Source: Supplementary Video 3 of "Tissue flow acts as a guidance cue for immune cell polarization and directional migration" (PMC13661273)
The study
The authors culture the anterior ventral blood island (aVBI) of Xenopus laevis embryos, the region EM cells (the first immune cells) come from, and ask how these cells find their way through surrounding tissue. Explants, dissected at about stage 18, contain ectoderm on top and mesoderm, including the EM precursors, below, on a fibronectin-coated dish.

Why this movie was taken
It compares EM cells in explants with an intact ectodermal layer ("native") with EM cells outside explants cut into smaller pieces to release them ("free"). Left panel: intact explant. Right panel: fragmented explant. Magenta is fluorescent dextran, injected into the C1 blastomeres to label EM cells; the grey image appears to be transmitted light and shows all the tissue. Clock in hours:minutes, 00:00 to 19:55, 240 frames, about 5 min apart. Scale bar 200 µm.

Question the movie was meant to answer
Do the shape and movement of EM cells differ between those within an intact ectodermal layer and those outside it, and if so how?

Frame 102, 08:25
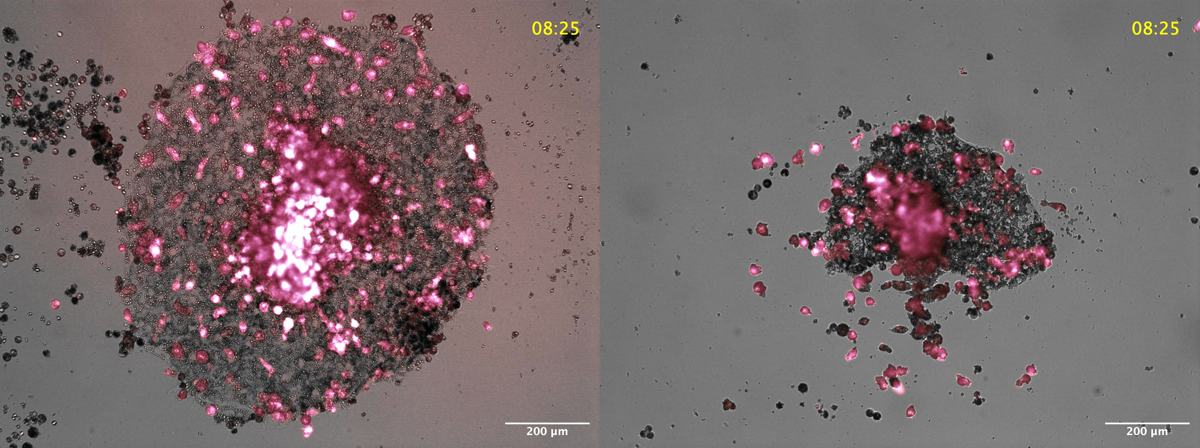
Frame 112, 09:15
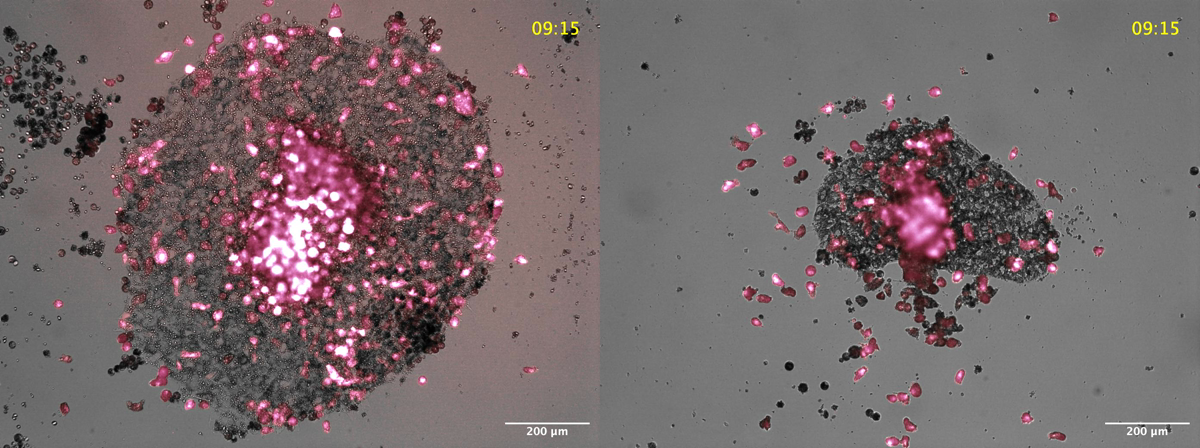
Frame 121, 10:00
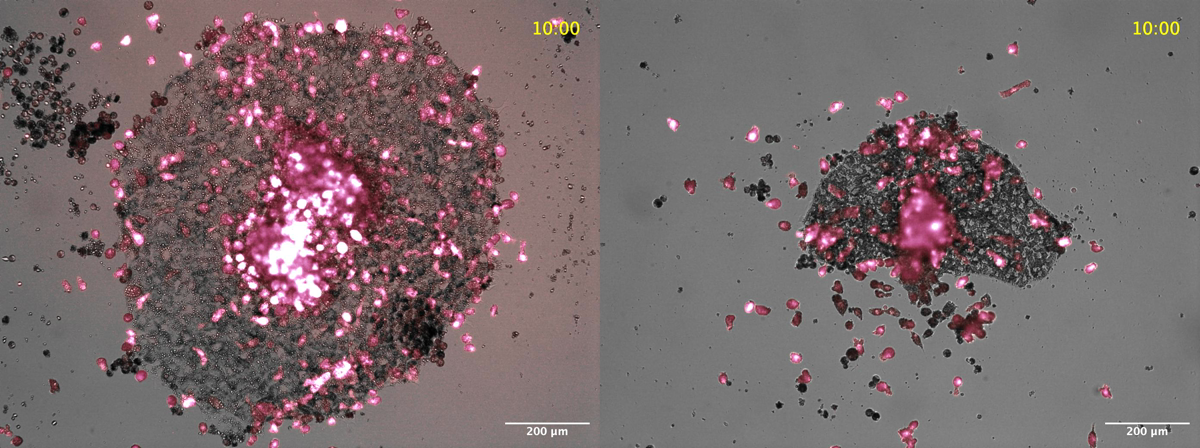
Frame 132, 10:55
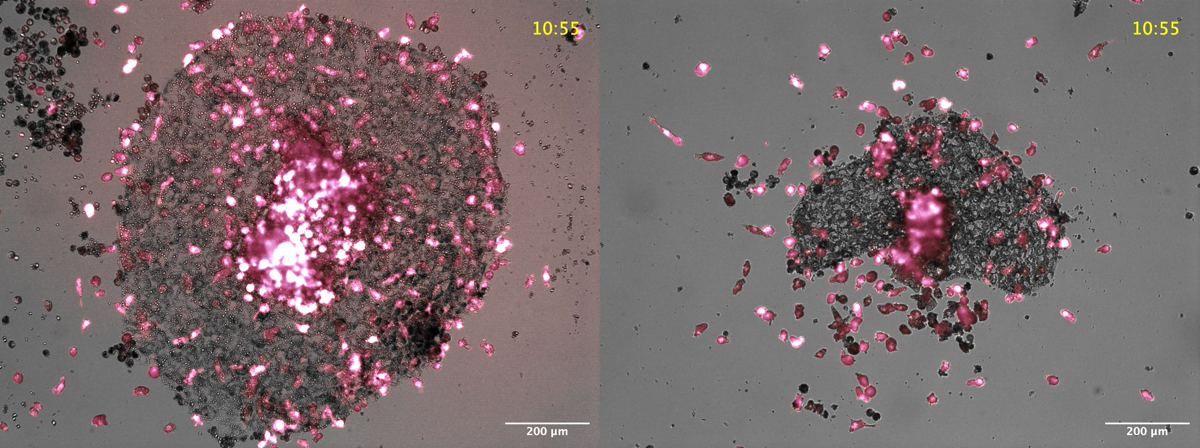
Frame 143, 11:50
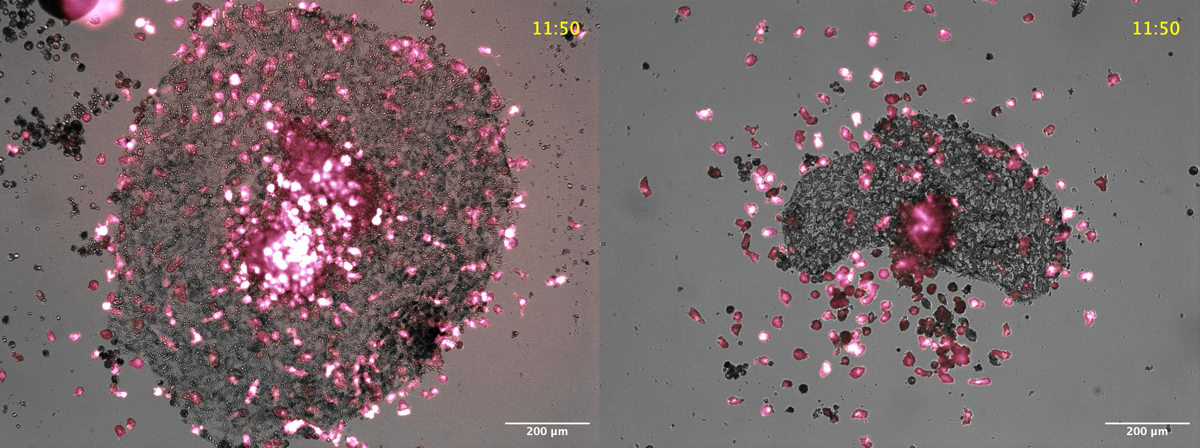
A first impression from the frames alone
The fragment core may release EM cells in pulses about 1.5 to 2 hours apart. Seen: the core alternates between compact and loose. It is loose or lobed near 09:15, 11:05, 12:55, 14:45-15:20, 16:50, 18:05-18:30 and 19:30-19:55, and compact near 10:00, 11:50, 14:10, 16:00, 17:35 and 19:00-19:20. Several loose phases come before a string of labelled cells in the sheet or notch. Inference: release may be relaxation-like, with tension or cohesion building up, giving way, letting a batch of cells go and recovering. Batches of precursors losing adhesion together is another possibility. Unevenly spaced viewing could create an apparent rhythm.

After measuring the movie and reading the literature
Myeloid cluster loosens irregularly; no rhythm detected
In one cultured frog tissue fragment, the cluster of immune-cell precursors changes shape as it shrinks, but measuring every frame found no preferred interval in 11 of 11 shape and cell-count measures, so the apparent 1.5 to 2 hour pulse is probably irregular change read as a beat; release of cells in small groups was not excluded.

This concerns one fragment, and two tests it needs could not be made: release was counted, not tracked, and nothing reports tension or adhesion. Counting is weak, since even planted batches of 20 cells were found in only 31 of 60 trials.

The first reader saw the labelled precursor cluster switch between loose and compact and suspected that it lets embryonic myeloid cells go in pulses. The shape change is real. The core shrinks to about two fifths of its 9 h area, and bright in-focus cells appear at its right edge at 15.2-15.9 h and later at its notch side.

No rhythm was detected. I outlined the core in every 5 min frame and compared its fluctuations with random series of similar short-term memory. None of 11 shape, brightness and count series has significant excess at 1.4-2.1 h; the nearest are solidity (p=0.070) and in-sheet cells (0.083). The strongest periods differ between measures. Rhythm-free series sampled at frames from the supplied sheets show peaks 1.8±0.4 h apart, much what the reader described. The reader's loose and compact times lean the right way in three shape measures but not significantly (p=0.17-0.53). A planted rhythm of 8% in radius was recovered in 53 of 60 trials, one of 5% in 29.

Some results lean the other way. Two of 16 tests link loosening to later efflux (p=0.01-0.03), and the radius link is strong before 16 h (r about 0.58). But the smallest p does not survive correction (0.27), nor does that link survive removing sheet-mask change (p=0.27). In-sheet cell number (p=0.050) and, in a poorer mask, core intensity (p=0.022) differ at the named times, uncorrected. Small irregular groups leaving together remain possible.

Three explants in Video 1 show no emergence rhythm, and three fragments in Video 6 none in area over 7 h. None is a close replicate.

The best explanation is irregular remodelling of a dwindling cluster, seen out of focus in one plane. That cells leave one by one, and why, is inference.

The paper says cells leave as single cells by an undefined signal, perhaps contact inhibition of locomotion. The text read, the reviewers' file and the viewed Reporting Summary pages mention no pulses. Figure images were unavailable. Six searches found no such report, but with no rhythm shown, nothing is left as new.

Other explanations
(1) Tension-relaxation with a 1.5-2 h period. FOR: solidity period 2.01 h, p=0.070; Rg precedes free-cell rate by 1.25 h, r about 0.58 in 8-16 h. AGAINST: 0 of 11 series significant; family-wise p=0.27; named times fail; a small (5% or less) shape rhythm would often be missed. No force readout. About 5%.
(2) Aperiodic groups losing adhesion together. FOR: bright-cell event at 15.2-15.9 h; the lag correlations. AGAINST: lags inconsistent, 0 to 2 h. Not excluded: count power is poor. About 30%, compatible with the best explanation.
(3) Focus and geometry. FOR: core defocused beside in-focus cells; drift of tens of px; free-cell rate anticorrelated with sheet-mask change, r=-0.48. AGAINST: some cells clearly leave. Contributory, about 60%, not tested with depth data.
(4) Uneven viewing of irregular change. FOR: a check simulation reproduces the spacing. AGAINST: surrogates at every frame give similar spacing (1.61 h), so uneven viewing is not essential. Part of the best explanation.

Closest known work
Nearest opened: PMC13661273, same system and movie; cells leave a cluster singly; release timing within the run is not analysed. PMC6235569 (opened in part): damped collective oscillations over tens of hours in an MDCK epithelium, needing actomyosin and E-cadherin; a flat sheet, not a mesenchymal cluster shedding cells. Abstract or opening only: PMC4761371 (contact inhibition of locomotion, the dispersal mechanism the paper suggests), PMC7043108 (pulsed actomyosin), PMC13607135 (Xenopus primitive myeloid cells, glucose metabolism). Six searches gave no report of hour-scale pulsed release from a myeloid cluster, in open PMC titles and abstracts only. Left as new: nothing established.

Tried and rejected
Fixed-threshold masks jumped between core and notch clump, as did a first sheet-restricted mask (band p=0.22-0.95, but intensity at named times p=0.022). A half-maximum mask on a smoothed track was steadier. Notch-cell count within 80 px was a poor efflux measure because the sheet mask swallows crowded notch cells. Rg-to-free-rate link was tested by time window, mask regression and family-wise correction. Video 6 fragment A has visible peaks 1.75 h apart, CV 0.14, but does not beat surrogates (p=0.17). My earlier wording that the core elongates was dropped as unmeasured.

